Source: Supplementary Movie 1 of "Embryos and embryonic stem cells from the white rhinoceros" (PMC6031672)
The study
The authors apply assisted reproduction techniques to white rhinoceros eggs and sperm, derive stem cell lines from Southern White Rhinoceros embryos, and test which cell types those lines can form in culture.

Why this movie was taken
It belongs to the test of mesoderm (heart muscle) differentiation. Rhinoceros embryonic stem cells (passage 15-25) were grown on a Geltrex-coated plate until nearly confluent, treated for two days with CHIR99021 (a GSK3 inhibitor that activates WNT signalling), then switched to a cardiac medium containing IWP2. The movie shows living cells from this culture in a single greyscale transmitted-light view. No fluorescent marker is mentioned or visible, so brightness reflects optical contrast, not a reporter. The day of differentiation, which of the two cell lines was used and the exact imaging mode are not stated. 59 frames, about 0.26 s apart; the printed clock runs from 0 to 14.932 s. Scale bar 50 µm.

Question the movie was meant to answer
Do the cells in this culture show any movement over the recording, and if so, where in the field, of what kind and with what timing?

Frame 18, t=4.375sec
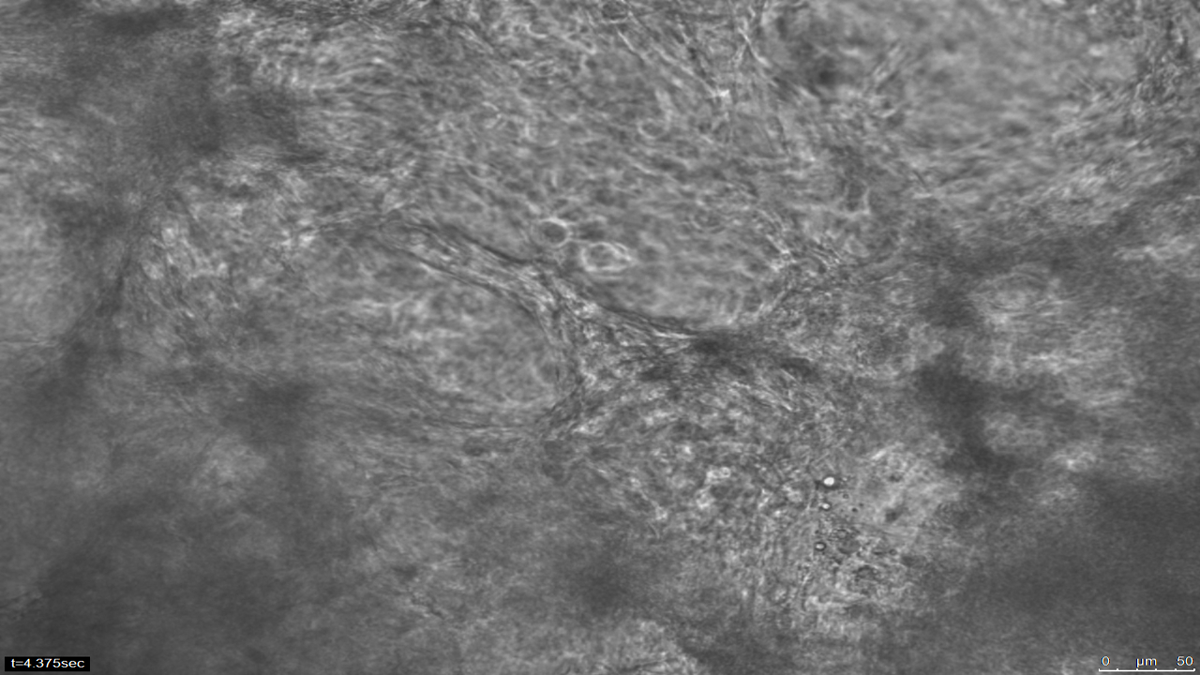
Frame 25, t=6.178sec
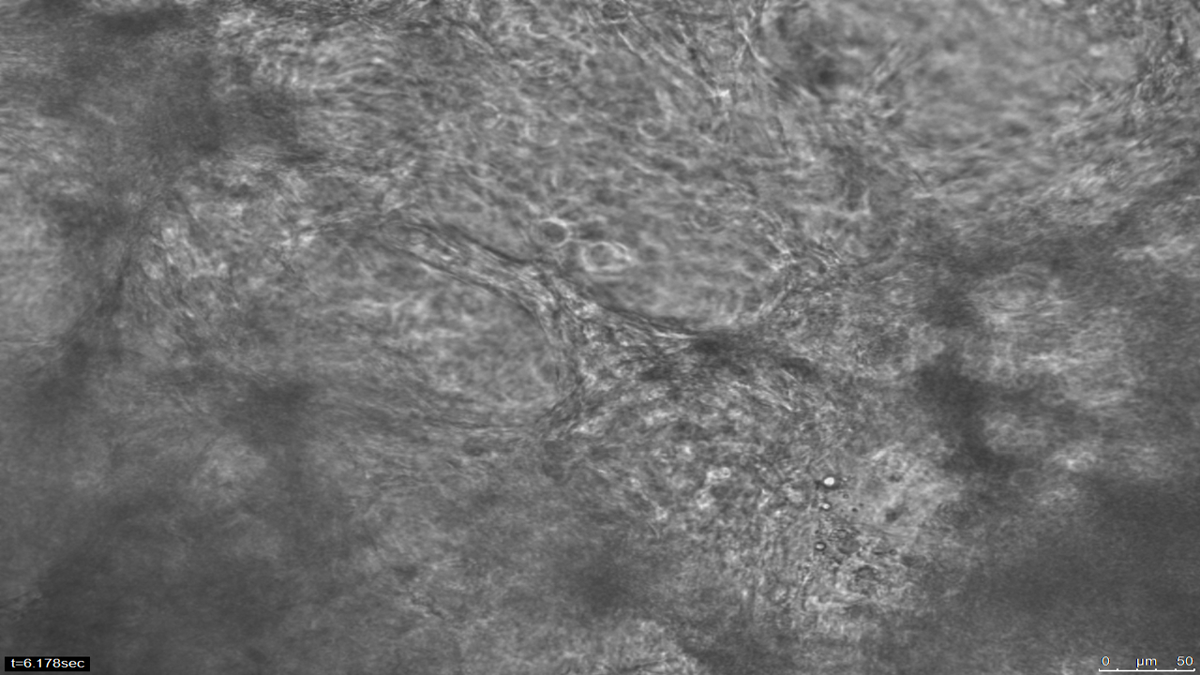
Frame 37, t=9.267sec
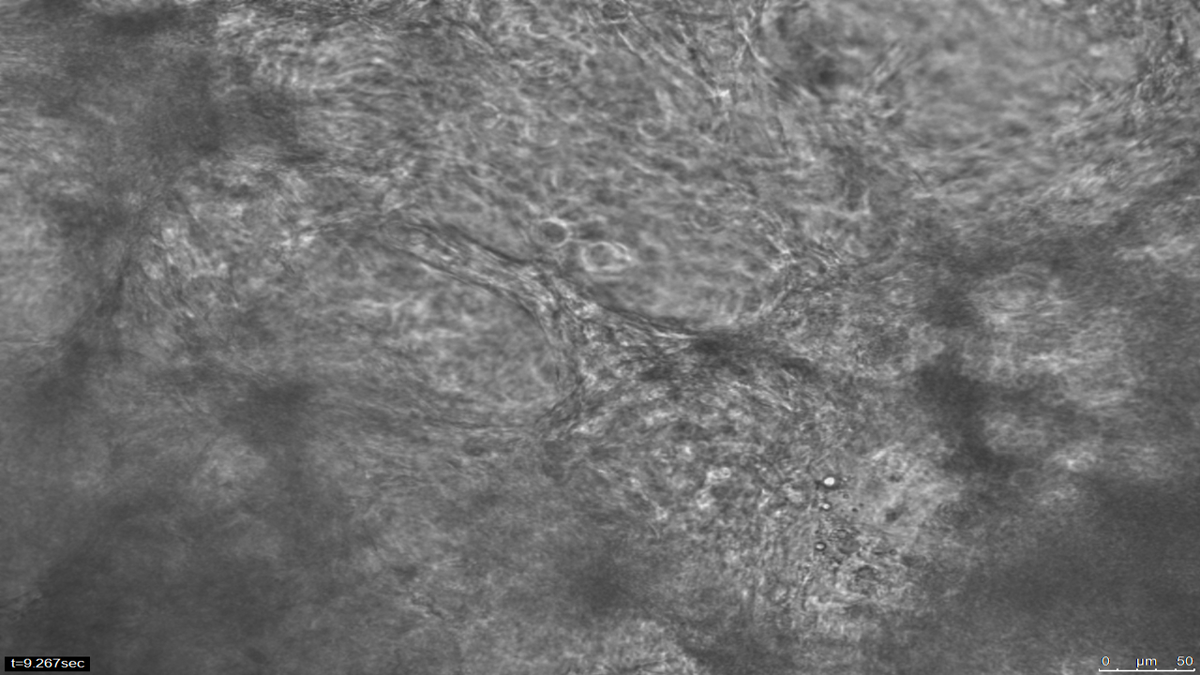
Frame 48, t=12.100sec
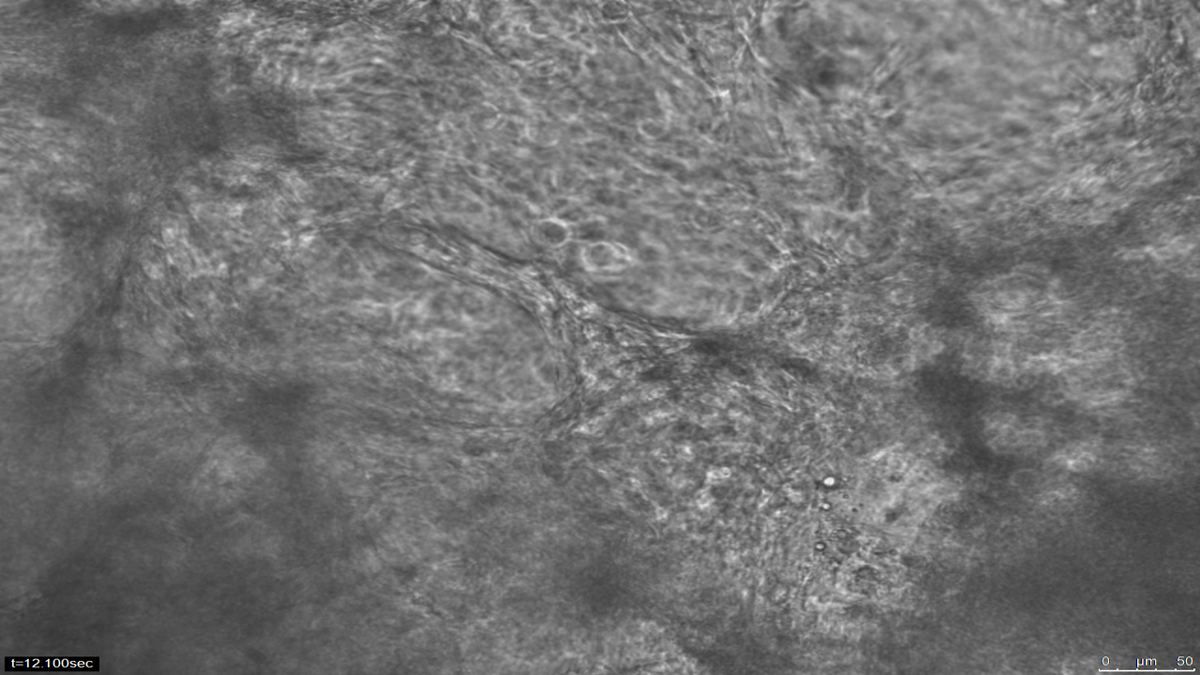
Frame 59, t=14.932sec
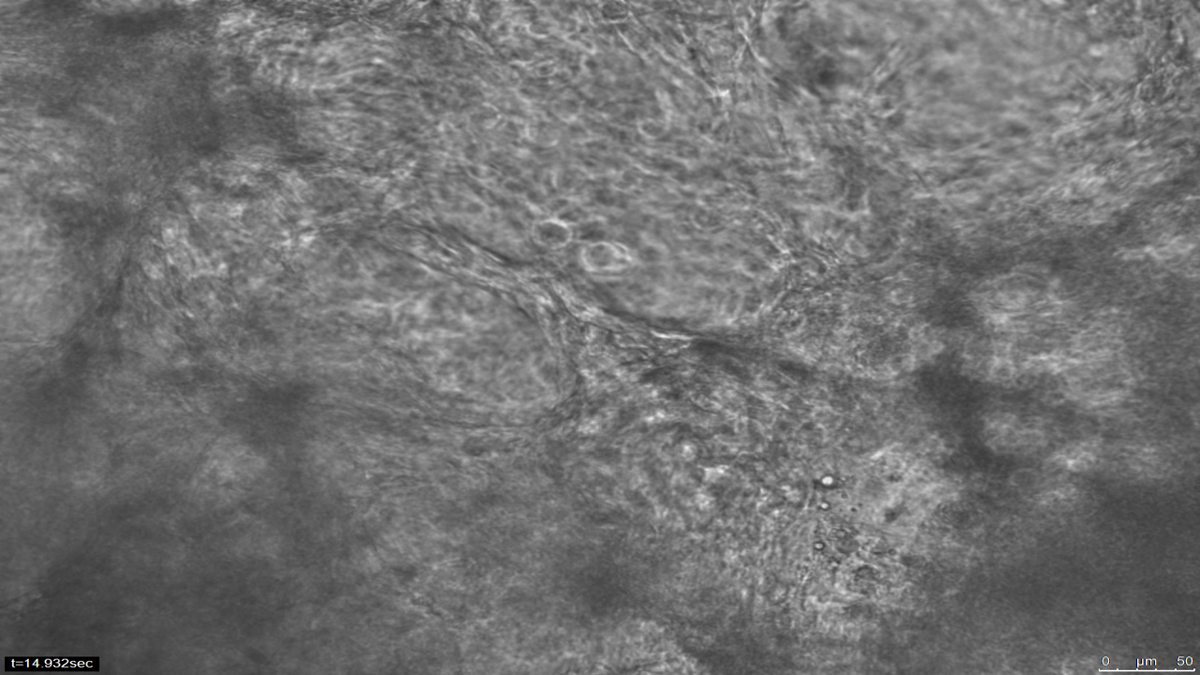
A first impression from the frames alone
The beats cannot be both evenly timed and identical: real beat-to-beat variation is needed. This corrects my summary, which said sampling alone could explain the uneven beats. Mean spacing is 5.9 frames, so frames six apart sample almost the same phase of each beat, slipping slowly one way. With even timing and one identical single-peaked twitch, amplitudes in frames 29, 35, 41, 47, 53 and 59 should rise and fall at most once. The flank pulls in my notes are 3.8, 1.2, about 0.2, 3.1, only a trace, and 2.8 µm. Frames 35 and 41 lie between two strong samples yet are weak, and so does frame 53. Either single beats come early or late by part of a frame, or their force varies. Around frame 52 an early weak beat followed by a longer gap and a strong beat would resemble premature-beat restitution in heart muscle, but frame 41 does not follow a clearly short interval. Jitter in the pacemaker, variable recruitment of cells and calcium-store refilling are all possible. The argument assumes the printed clock is evenly spaced.

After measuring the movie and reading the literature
Rhino heart cells beat slightly unevenly in time
In one 15-second film of ten beats from rhinoceros stem-cell-derived heart cells, the beats are not equally spaced, and of the four that look weak one is shown to be full-strength but caught at its start, two look caught while relaxing, and one stays undecided.

A patch of heart-like cells twitches about every 1.5 s, and the question was whether its uneven look could come purely from a slow camera. First the limits: there is one movie, ten beats and nine intervals, no fast or calcium imaging and no raw metadata, so cause is untested. Jitter beyond slow drift hangs largely on one beat, 41.

The observation holds. The clock is even and no frame repeats. Displacements in frames 29, 35, 41, 47, 53 and 59 are 1.40, 0.46, 0.08, 1.23, 0.09 and 1.20 µm, in the reader's ratios. Even timing with one single-peaked twitch leaves a misfit of 0.87, against at most 0.018 for simulated regular beating, although the first five beats alone fit. Two beats were split over two frames, 41/42 and 52/53.

The interpretation narrows: timing must vary, while force need not. Four of ten beats (6, 17, 23, 52) are double exposures of resting and fully contracted tissue; a mixture explains 87-92% of the change, whereas a synthetic one-third contraction reaches 42% and stays sharp. Beat 52 was thus full-size. A relaxation shape taken independently from frames after strong beats is present in 4 of 4 putative relaxing frames (12, 35, 42, 53) and none of the other eight. So of four weak-looking beats, one is shown full-strength, two look like relaxations, and beat 41 is undecided. Displacement left one frame later follows inferred phase (-0.97, a check, order chosen after inspection) and not amplitude (-0.37, not significant).

Phase order alone bounds timing: some beat lies at least 86 ms off any constant or quadratic rhythm, and interval variation is at least 6.6%. Simulated regular beating reached that bound in 0 of 120 runs. Dropping any other single beat leaves at least 74 ms (constant) and 48 ms (drifting). Dropping beat 41 leaves 74 ms against a constant rhythm but only 9 ms against gradual slowing. Strict periodicity is excluded; beat-to-beat jitter is likely, not proven. Restitution of a weak premature beat at 52 is disfavoured.

The source paper says only that beating cells were obtained; text passages, Figs 3 and 4, supplement and review file give no rhythm. The nearest opened paper measures 2-3% interval variation in human ES- and iPS-derived clusters; another measures intervals from video, mean 1.57 s. What is new is the species only, in one culture. Filming at 50-100 frames per second for minutes would settle it.

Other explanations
1. Force or recruitment varies as the main cause (about 0.15). For: beat 41/42 is tiny in both frames; blend evidence there is ambiguous. Against: of 4 weak-looking beats, 52 is a partial exposure of a full contraction; 12 and 35 carry the relaxation shape, which makes them consistent with, but does not prove, full strength. Some force variation as well as jitter is not excluded.
2. Smoothly slowing rhythm without jitter (about 0.15). Fits to 9 ms if beat 41 is dropped, 0 ms if 41 and 52 are both dropped; misfit 86 ms with all beats. Coarse phase classes alone leave 23 ms.
3. Perfectly even identical beats, unevenness from sampling alone (below 0.03): rejected by amplitude fit and by ordering, 59-86 ms whichever of the tested beats are dropped.
4. Uneven true frame times or conversion blending (about 0.04). Against: even clock, no duplicates; after blended frames 17 and 23 the next frames are near rest (.046, .040). Raw metadata unavailable.
5. Weak premature beat with restitution at 52 (about 0.05): short interval before it is supported if the phase order holds, but the beat was full-size.
6. Drift or focus: control-area sharpness 0.998-1.005 in beat frames.

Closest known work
Nearest: PMC6773847 (passages opened): beat rate variability in 21 hESC and 19 hiPSC clusters by electrode arrays, 1.30 and 1.26 Hz, mean CV 0.020 and 0.030. Same: spontaneous interval variation in stem-cell-derived heart cells. Differs: human, electrical, long recordings. New here: only the species, plus a bound (CV >=6.6%, or >=2.6% without beat 41) from 9 intervals, too few to claim more variability than human cells.
PMC8178324 (passages opened): video-measured intervals and CV in hES-derived clusters, mean 1.57 s; same phenomenon and readout, human and mouse.
PMC6403385 (passages opened): interval scaling in human iPS-cardiomyocyte aggregates.
PMC3984432 (passages opened): image-correlation analysis of human cardiomyocyte beating at 30-50 frames/s.
PMC8904600 (passages opened): northern white rhino iPS beating cardiomyocytes, similar protocol; matched passages give no rhythm.
PMC5106508: search result only, not opened.

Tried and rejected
Dense optical flow gave no output; replaced by block tracking. Rolling line-scan as a cause: displacement in 29, 47, 59 is nearly uniform from top to bottom. Faster aliased rhythm: no better fit at any scanned frequency down to about 2 frames, and folding is unchanged by aliasing. Other moving regions as an independent clock: they move at other frames (left: 12, 26, 30, 37, 42, 49, 55), so do not report this pacemaker. Ordinary motion blur replaced by rest/contracted double exposure after the sweep control. My earlier statement that most weak beats are full-strength was too broad: 1 of 4 is shown. Limits: the a check simulation used one assumed waveform, known phase classes, short exposure and low noise, so it does not test misclassification of shape.

